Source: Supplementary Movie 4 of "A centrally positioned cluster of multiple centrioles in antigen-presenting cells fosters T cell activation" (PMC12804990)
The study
The authors ask how centrioles are arranged in mouse dendritic cells (DCs), some of which carry more than the usual two, when DCs present antigen to T cells, and whether this matters for T cell activation.

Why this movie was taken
It is one of four live recordings of early DC-T cell contacts, with two or multiple centrioles and one or several T cells. Here the DC has multiple centrioles and contacts more than one T cell. The bone marrow-derived DC expresses CETN2-GFP (green; centrioles appear as bright spots) and was loaded with ovalbumin peptide; the OT-II T cells recognise that peptide and carry the calcium dye Cal520 (also green, brighter when calcium rises). Blue is a DNA stain (Vybrant DyeCycle Violet). White arrowheads mark the centrioles; a thin white line outlines the large central cell. Cells are under agarose, imaged by confocal microscopy from just after mixing. Single panel, one frame every 20 s, printed clock 00:00 to 29:40 (min:s). Scale bar 10 µm.

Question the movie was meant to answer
Where are the DC's centrioles, relative to each other, the nucleus and the T cells, over time during contact?

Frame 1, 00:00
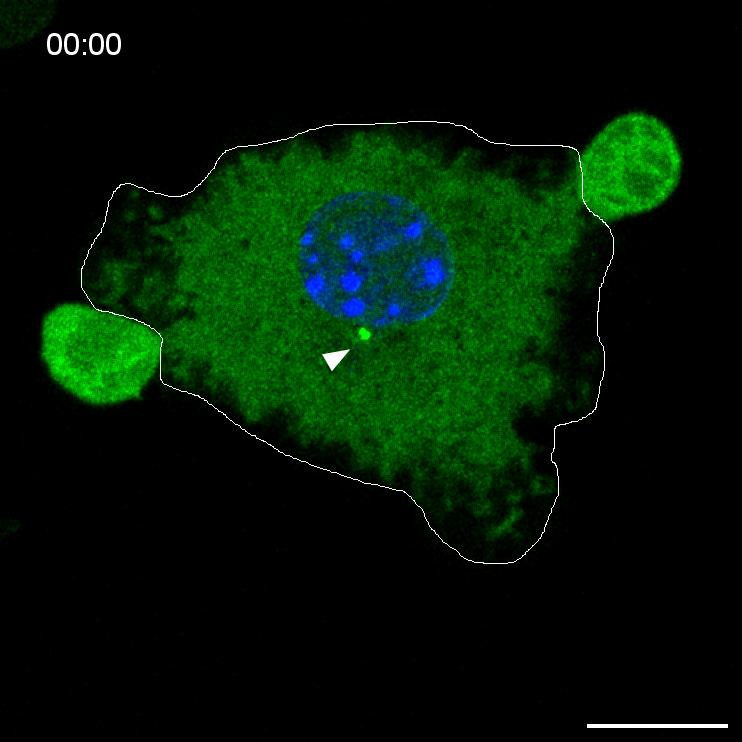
A dendritic cell is presenting ovalbumin peptide on MHC class II to two OT-II T cells, whose receptors recognise that complex. Receptor engagement normally raises T cell calcium within seconds to minutes, and in many synapses the T cell moves its own centrosome toward the contact. Whether the DC does likewise is less settled. Its centrioles organise microtubules and so could direct traffic toward a T cell. With extra centrioles and two partners, the DC could keep them together, split them between contacts, or send them all to one.

Both T cells already touch opposite flanks of this broadly spread DC, one seated in a concavity of its edge. Their Cal520 signal is bright, which would fit early signalling, but without a pre-contact baseline this cannot be called a calcium rise. The CETN2-GFP centrioles form one compact, slightly lobed cluster just beneath the nucleus, too tight to count, and roughly 15 and 19 µm from the two contacts. So at the start they sit within 1 µm of the nuclear envelope, docked at neither synapse. The diffuse CETN2-GFP pool fills the cell body but thins out in the peripheral protrusions, probably flat lamellae. The rounded nucleus with discrete chromocentres, typical of mouse cells, indicates interphase.

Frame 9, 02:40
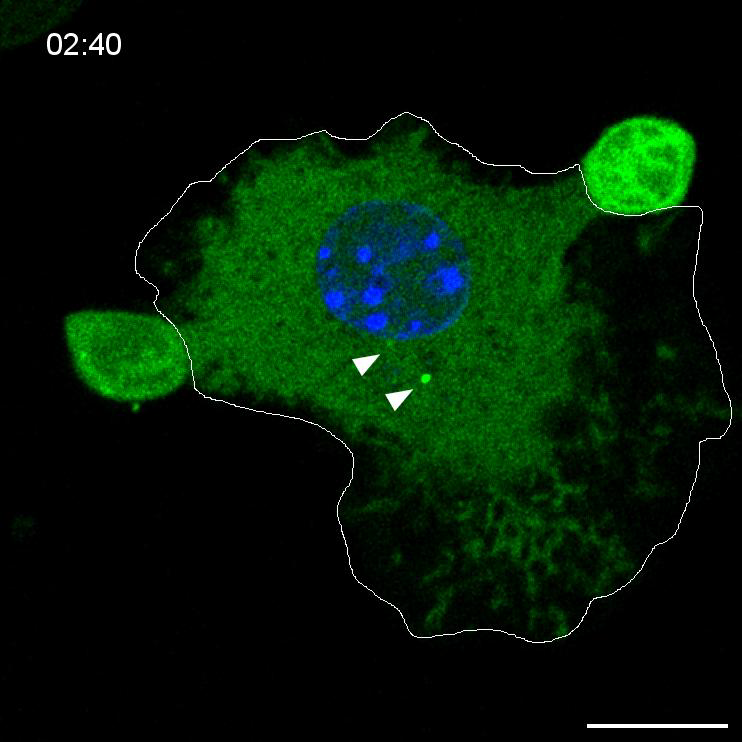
The DC's centriole cluster is coming apart while the cell shifts its body away from its peptide-specific partner on the left. Within 20 s the single CETN2-GFP cluster resolves into two spots about 1 µm apart. Between 01:40 and 02:00 one of them jumps nearly 2 µm outward, and by 02:40 the two are about 3.5 µm apart: one stays beside the nucleus, now barely detectable and probably out of focus, while the bright one sits nearly 3 µm below the nuclear edge. That spot has moved roughly 5 µm, against 1 to 2 µm for the nucleus, so it is not simply being carried along. Its direction follows the lamella advancing on the lower right, and it is still about 17 µm from both contacts. This fits coupling to motility, perhaps through microtubule pulling, better than docking at a synapse.

The DC is spreading, its outlined area growing by about 30%, although its left edge retracts; that T cell stays attached and follows, while the DC margin extends beneath the other. The latter's Cal520 brightens at 01:00, dims, then brightens again, suggesting repeated calcium transients. The left T cell also brightens, at 01:40, and has dimmed by 02:40.

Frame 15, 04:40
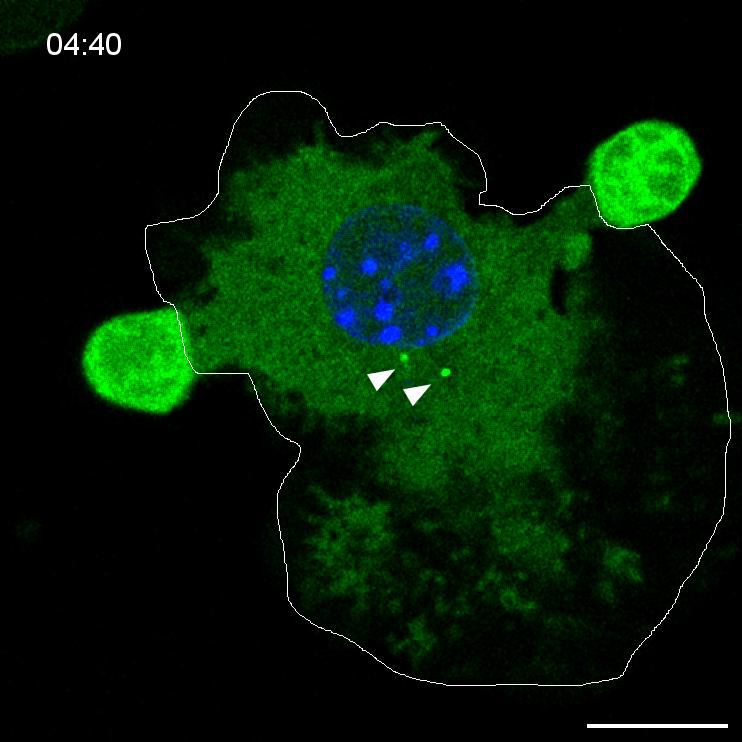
The DC now holds its centrioles as two separate groups that stay near the nucleus and favour neither T cell. The perinuclear spot becomes clearly visible from 04:00, supporting the idea that it had been out of focus. The two spots reach about 4 µm apart at 04:00 and close to 3 µm by 04:40, with the dimmer one within 1 µm of the nucleus. The brighter one may contain more centrioles, though focus could also explain this. Both remain about 15 to 18 µm from the contacts. The lower lamella advances another 4 to 5 µm, yet the brighter spot shifts only 1 to 2 µm sideways and ends nearer the nucleus, which weakens my earlier link to motility. Nuclear and microtubule anchoring may be holding them.

Signalling proceeds meanwhile. The left T cell rounds up and its Cal520 brightens from about 04:00, consistent with a calcium-associated stop response. The other dims by 03:20, flares at 03:40 as it becomes pear-shaped, then partly falls back, another probable transient. So neither apparent calcium rise required a centriole visibly docked at the contact.

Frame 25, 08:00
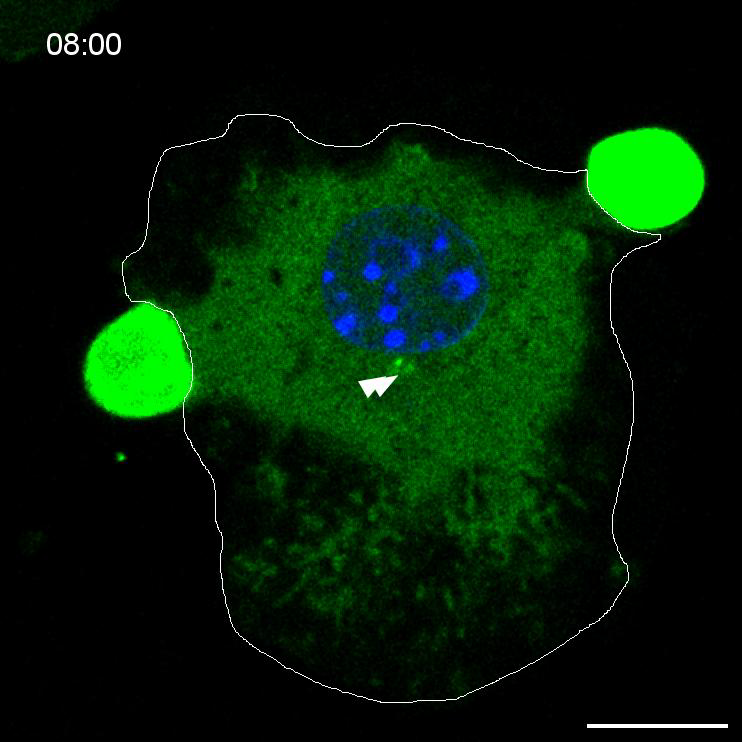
The DC gathers its two centriole groups back together beside the nucleus while both T cells keep signalling. The groups are almost 4 µm apart at 05:00 and nearly 3 µm apart from 06:00 to 07:00, then close to about 1.5 µm by 07:20 and under 1 µm by 08:00. The outer group does most of the travelling; the perinuclear one hardly moves, as if anchored there. A fast approach after minutes of wide spacing suggests active pulling, probably by dynein on microtubules or a re-formed linker, though neither is visible. The two groups fade at different times, the inner at 05:20 and the outer at 06:40 and 08:00, so they probably lie at different depths. Brightness therefore says little about how many centrioles each holds, and their true separation may be larger than it looks.

The reunited cluster lies about 15 and 18 µm from the contacts, still docked at neither. Even so, the right T cell's Cal520 is at or near saturation from 05:20 onward apart from a dip at 06:00, which fits sustained calcium, although saturation would hide further transients. The left T cell peaks at 05:20, falls, blinks up at 07:00 and peaks again at 08:00. Meanwhile the DC withdraws its right lamella by about 7 µm and extends its lower left, yet keeps both contacts.

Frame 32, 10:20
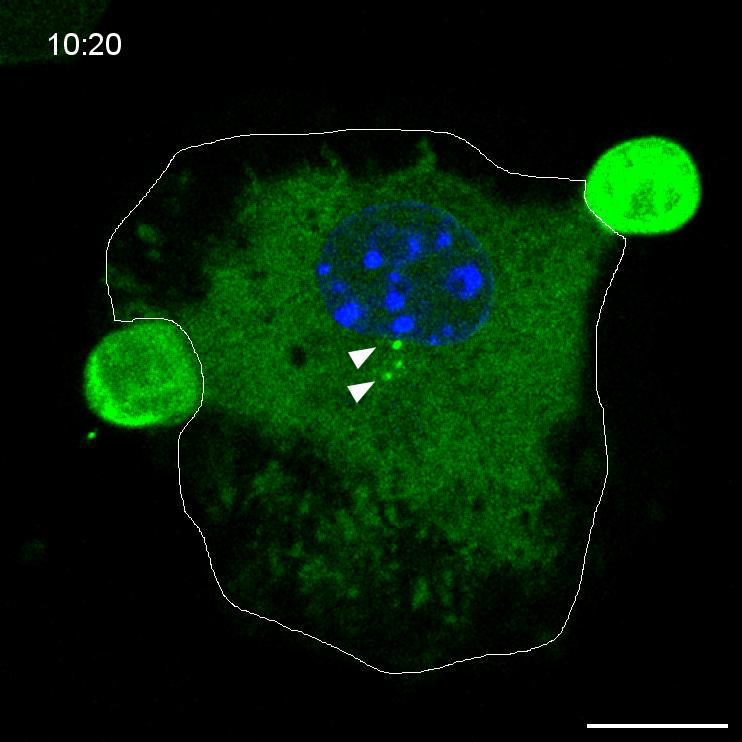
The DC's centrioles loosen again almost as soon as they come together, so the reunion was brief and any re-formed linker did not hold. The cluster is a single focus only at 08:20; a second spot already stands 1 µm away at 08:40, and by 09:40 the group resolves into at least three CETN2-GFP spots, spanning a little over 2 µm by 10:20. This confirms extra centrioles, though each spot could hold more than one.

One spot hugs the nucleus and the others trail away from it, lining up with neither T cell. They probably remain loosely coupled within one microtubule-organising region, about 14 and 18 µm from the contacts. The nucleus, round until now, begins to elongate and to flatten on the side facing them.

The DC's left flank pulls back until 09:20, then extends and cups that T cell more deeply, so contact remodelling needs no nearby centriole. Both T cells stay bright until 10:00, then dim together at 10:20, the left one more strongly. Calcium may be falling, but a focus shift could contribute.

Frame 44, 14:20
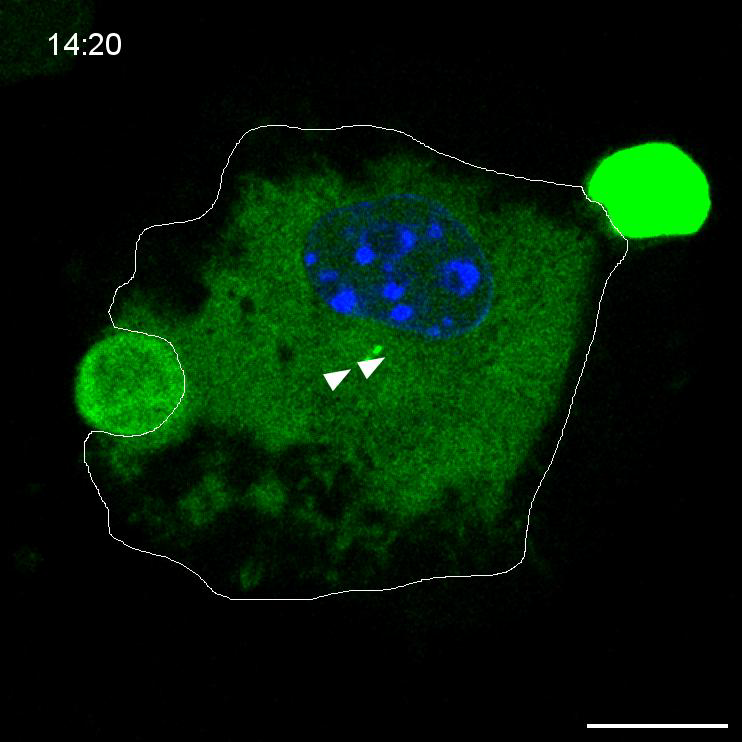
The DC keeps its centrioles near the nucleus while remodelling its edge around the left T cell, but how tightly it gathers them is partly hidden. Three CETN2-GFP spots remain separate through 12:00, spanning up to about 2.8 µm. At 12:20 the spot that hugged the nucleus is no longer seen, while the other two remain where they were, about 1 µm apart, and dim; at 13:40 all but vanish. At 14:20 two spots lie less than 1 µm apart. The third may have merged with them or left the focal plane, so this is a possible regrouping rather than a proven one. The visible spots lie about 14 and 19 µm from the contacts. The nucleus beside them keeps elongating and its facing side stays flattened.

The DC pushes a lamella some 6 µm under the left T cell, probably by actin assembly, while withdrawing its lower and right margins. Yet that T cell brightens at 11:00 and then fades, with a smaller rise at 12:20, whereas the right one climbs to saturation by 12:20. Apparent calcium thus tracks neither the depth of wrapping nor centriole proximity. Because both brightened again, though the left only partly, the shared dimming at 10:20 was brief, not a lasting fall in calcium.

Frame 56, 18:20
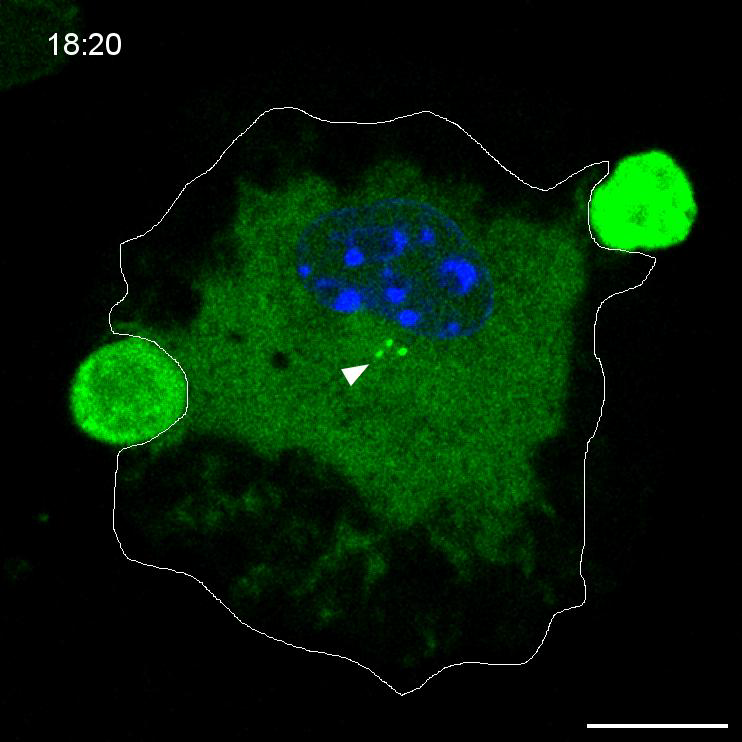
The DC tightens its centrioles, then lets them spread again by the nucleus, while shifting its contact remodelling to the right T cell. At 15:20 three CETN2-GFP spots are resolved within about 1 µm of one another, so all three had gathered. They leave focus at 14:40 and 16:00, and at 16:20 they form a triangle almost 2 µm across. At 18:20 it is 1.6 µm across, tighter than the 12:00 spread and about 15 and 17 µm from the contacts. The limited spacing favours loose tethering over division between synapses. The nucleus has become longer and slightly concave on the side facing them.

The DC raises arms on both sides of the right T cell, turning a nearly flat contact into a cup by 17:00, while its lower lip around the left one retreats after 16:20. It also spreads its lower margin by almost 7 µm, probably by actin assembly, without the centrioles following. The left T cell's Cal520 flares at 14:40, when the centrioles are also out of focus, and peaks again at 17:00 before falling, a probable further transient. The right one eases just below saturation from 17:00. It was already saturated as the cup formed, so any rise with deeper wrapping could not have been seen.

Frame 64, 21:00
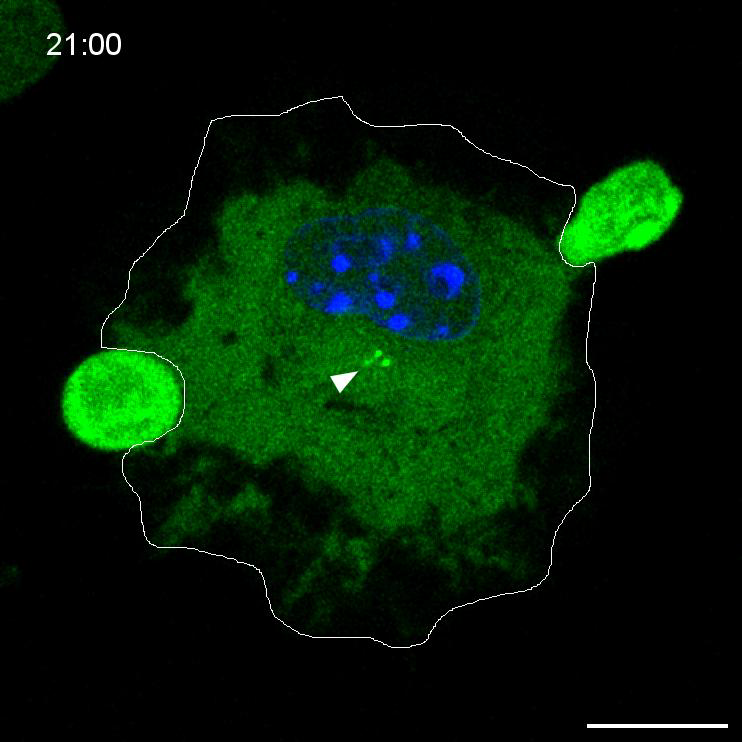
The DC keeps its three centrioles grouped beside the nucleus and moves them with it, while the right T cell gives up its broad, cupped contact. The CETN2-GFP spots fade at 18:40, 19:20 and 20:40, probably from focus, then return in the same triangle, now about 1.3 µm across. Centrioles and nucleus both shift roughly 1 µm leftward, supporting nuclear anchoring over pull from a synapse. From 18:40 thin clefts that exclude GFP appear just below the centrioles; they may be membrane compartments such as Golgi or endosomes, but nothing here labels them.

The DC withdraws both arms from the right T cell by 19:20, and its lower margin also retreats. That T cell's Cal520 starts falling at about 19:00, and from 20:00 the cell elongates, pressing a narrow end into the DC edge by 21:00. Because the dimming begins first, shape change alone does not explain it; calcium may be easing as the cell regains polarity. The contact now lies about 15 µm from the centrioles mainly because the T cell moved inward. The left T cell, still 14 µm away, brightens at 18:40, dims and brightens again at 21:00, suggesting continued transients, though its 18:40 flare coincides with a loss of centriole focus.

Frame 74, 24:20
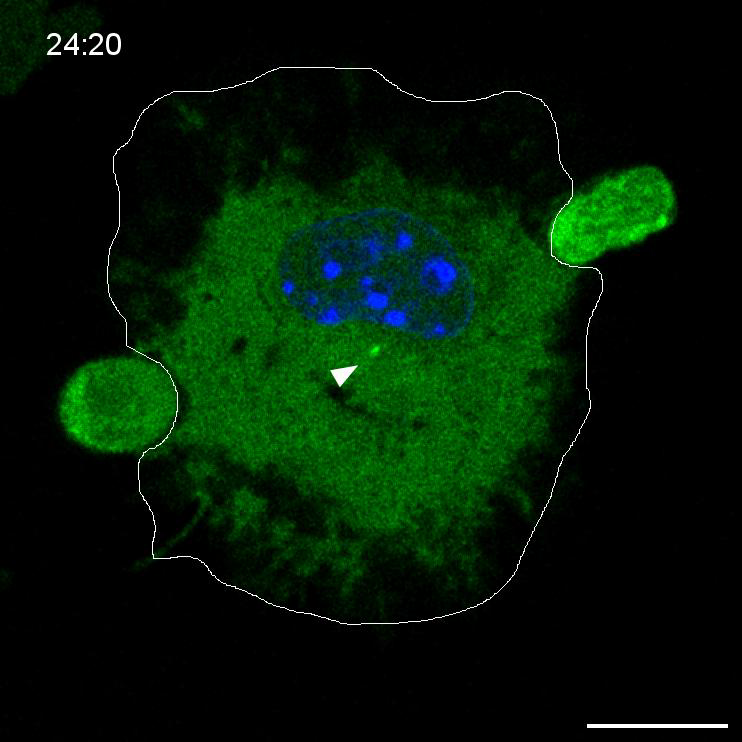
The DC keeps its centrioles in one small group by the nucleus while apparent calcium falls in both T cells. The triangle of CETN2-GFP spots seen at 21:40 becomes one focus at 22:00, is back as three spots at 22:20 and is one focus again at 22:40. Two faint spots about 1.4 µm apart show at 23:20, the group nearly vanishes at 23:40, and one short, elongated spot returns. Changes that reverse within 20 s fit spots slipping in and out of the focal plane at least as well as clustering, so no new regrouping can be claimed. The group stays about 2 µm from the nucleus, facing a deepening dent in it, and now lies some 15 µm from each contact, favouring neither partner.

The left T cell's Cal520 dips, peaks again near 23:20 and fades by 24:20, while the right one declines from 21:40 as it lengthens into a rod. The DC's own signal stays steady, which argues against bleaching, so calcium is probably easing although both contacts persist. The DC briefly extends thin lips around the left T cell, then withdraws them, and spreads its upper left margin by 5 to 6 µm, probably through actin, without drawing the centrioles along.

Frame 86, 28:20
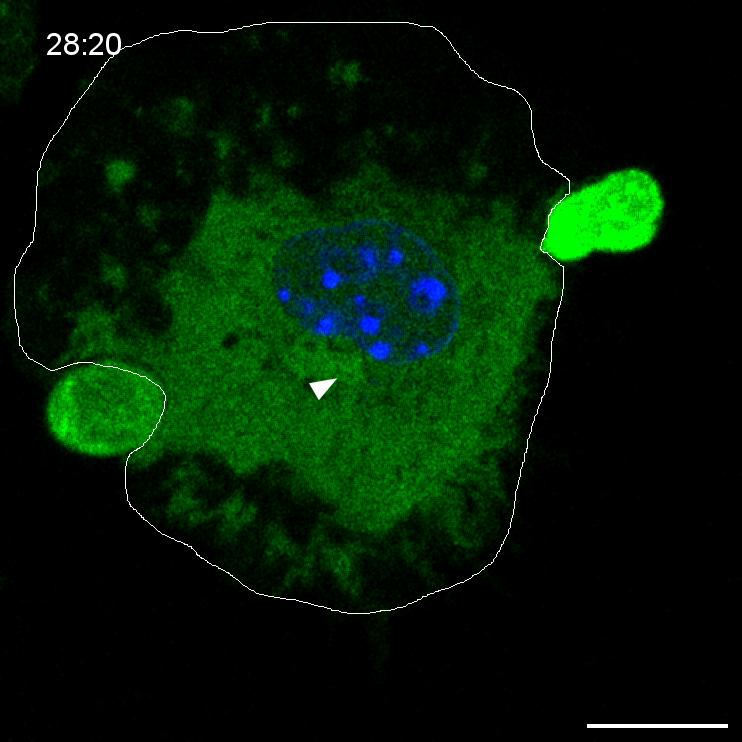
The DC keeps its centrioles together beside the nucleus even as it throws out a large lamella and signalling picks up again in its T cells. The CETN2-GFP focus shows a dim second spot about 1 µm away at 25:00 and again at 26:00, some 13 to 15 µm from the two contacts. It is lost at 25:40, faint from 27:00 and unresolved by 28:20, probably out of plane, so its final arrangement cannot be read. The nucleus turns slightly, bringing its lower lobe closer to the centrioles, and the dent facing them deepens to about 1 µm by 28:00.

The DC's upper left margin advances more than 6 µm by 28:20 and spreads above the left T cell while the right margin retreats; actin assembly probably drives this, without visibly drawing the centrioles along. Faint GFP already lies ahead of the drawn outline at 27:40, so the advance is more gradual than the outline's jump at 28:20 suggests.

The right T cell's Cal520 jumps at 25:00, partly falls, then nears saturation at 27:40, so the calcium easing I inferred at 24:20 was temporary. That T cell stays elongated, so rounding is not required for strong apparent calcium. The left T cell peaks at 26:20 and fades, out of step with its neighbour, suggesting independent signalling.

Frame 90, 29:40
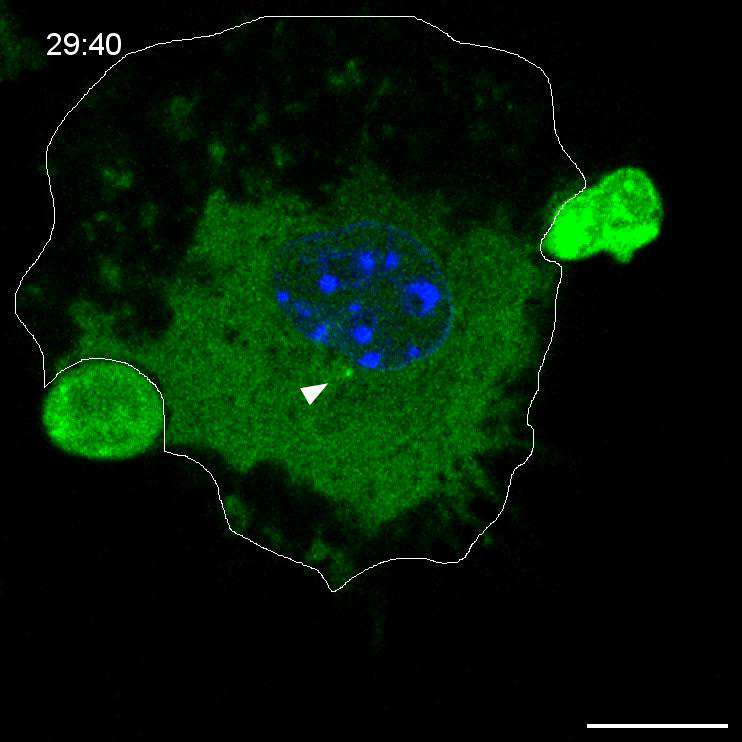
The DC ends the recording with its centrioles still beside the nucleus rather than at either synapse. The CETN2-GFP focus reappears at 29:00, fades at 29:20 and returns by 29:40 at the same place, about 1 µm from the lower nuclear lobe. This supports the earlier loss being one of focus. Only one bright spot with a faint neighbour is resolved, so the other centrioles are probably merged or out of plane. The group lies about 14 and 16 µm from the left and right contacts. Across the movie, the centrioles separate and regroup yet never divide between partners, favouring loose tethering and nuclear anchoring.

The DC withdraws its margin below the left T cell by about 5 µm, mostly after 29:00, losing the lower lip of that cup, while it spreads slightly beside the right T cell. The left T cell's Cal520 rises modestly; the right one's dims in its outer part but stays near saturation at the contact end. Apparent calcium signalling thus continues without visible centriole docking.

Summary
The dendritic cell (DC) presents ovalbumin peptide to two OT-II T cells on opposite flanks while its extra centrioles stay near the nucleus. The CETN2-GFP centrioles begin as one cluster (00:00), then form two groups 3–4 µm apart from about 02:00 to 07:00. They merge by 08:20, begin to loosen within 20 s and show at least three spots from 09:40 to 12:00. All three lie within about 1 µm at 15:20, open to almost 2 µm at 16:20 and stay 1.2–1.6 µm across from 18:20 until focus hides them after 22:20. Loose tethering plus nuclear anchoring, probably through microtubules, would explain this.

The DC meanwhile spreads, then remodels its edge, probably by actin assembly. It wraps the left T cell by 14:20, cups the right one at 17:00 and has spread a broad upper lamella by 28:20. Both contacts persist. The left T cell's Cal520 rises and falls repeatedly, though two brief flares (14:40, 18:40) coincide with lost centriole focus. The right one's stays near saturation for long periods, falls from about 19:00 to 24:20 and recovers. Apparent calcium signalling therefore continues without visible centriole docking.

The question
The DC's centrioles stay close together and beside the nucleus, and none is seen at either T cell. They range from merged to about 4 µm apart, and the group remains roughly 13–19 µm from both contacts (00:00, 08:00, 14:20, 24:20, 29:40). The right contact comes closer late on mainly because the T cell moves inward. The movie answers clearly for position relative to the nucleus and T cells, but only partly for the centrioles' mutual arrangement. Focus loss (14:40, 23:40, 25:40, 28:20) prevents a full count, and distances in depth are unknown. One cell cannot show whether clustering affects T cell activation.

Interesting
1. The DC's nucleus is round until about 08:00, flattens on the side facing the centrioles by 10:20 and carries a dent there about 1 µm deep by 28:00. Centrosomal microtubules may press on or pull at the envelope; in activated B cells the centrosome sits in a nuclear groove that depends on Nesprin-1 and Sun-1 (PMC8863768). I am fairly sure of the shape change and unsure of the cause. Imaging it in 3D with labelled microtubules and lamin, with dynein or LINC-complex disruption, would test this.

2. The centrioles separate and regroup twice (by 08:20 and by 15:20); an apparent later clustering at 22:40 cannot be told from focus loss. Linkers or motors may balance cohesion against spreading. I am sure of the first cycle and fairly sure of the second. Fast z-stacks with rootletin depletion or dynein inhibition, and DCs without T cells as controls, would show the mechanism and whether contact drives it.

3. The two T cells signal out of step on one DC, and the right one is bright even when elongated (27:40). Local peptide–MHC supply or T cell state may set calcium independently of its partner. I am moderately sure, given saturation and no baseline. A ratiometric calcium sensor with labelled peptide–MHC would test it.

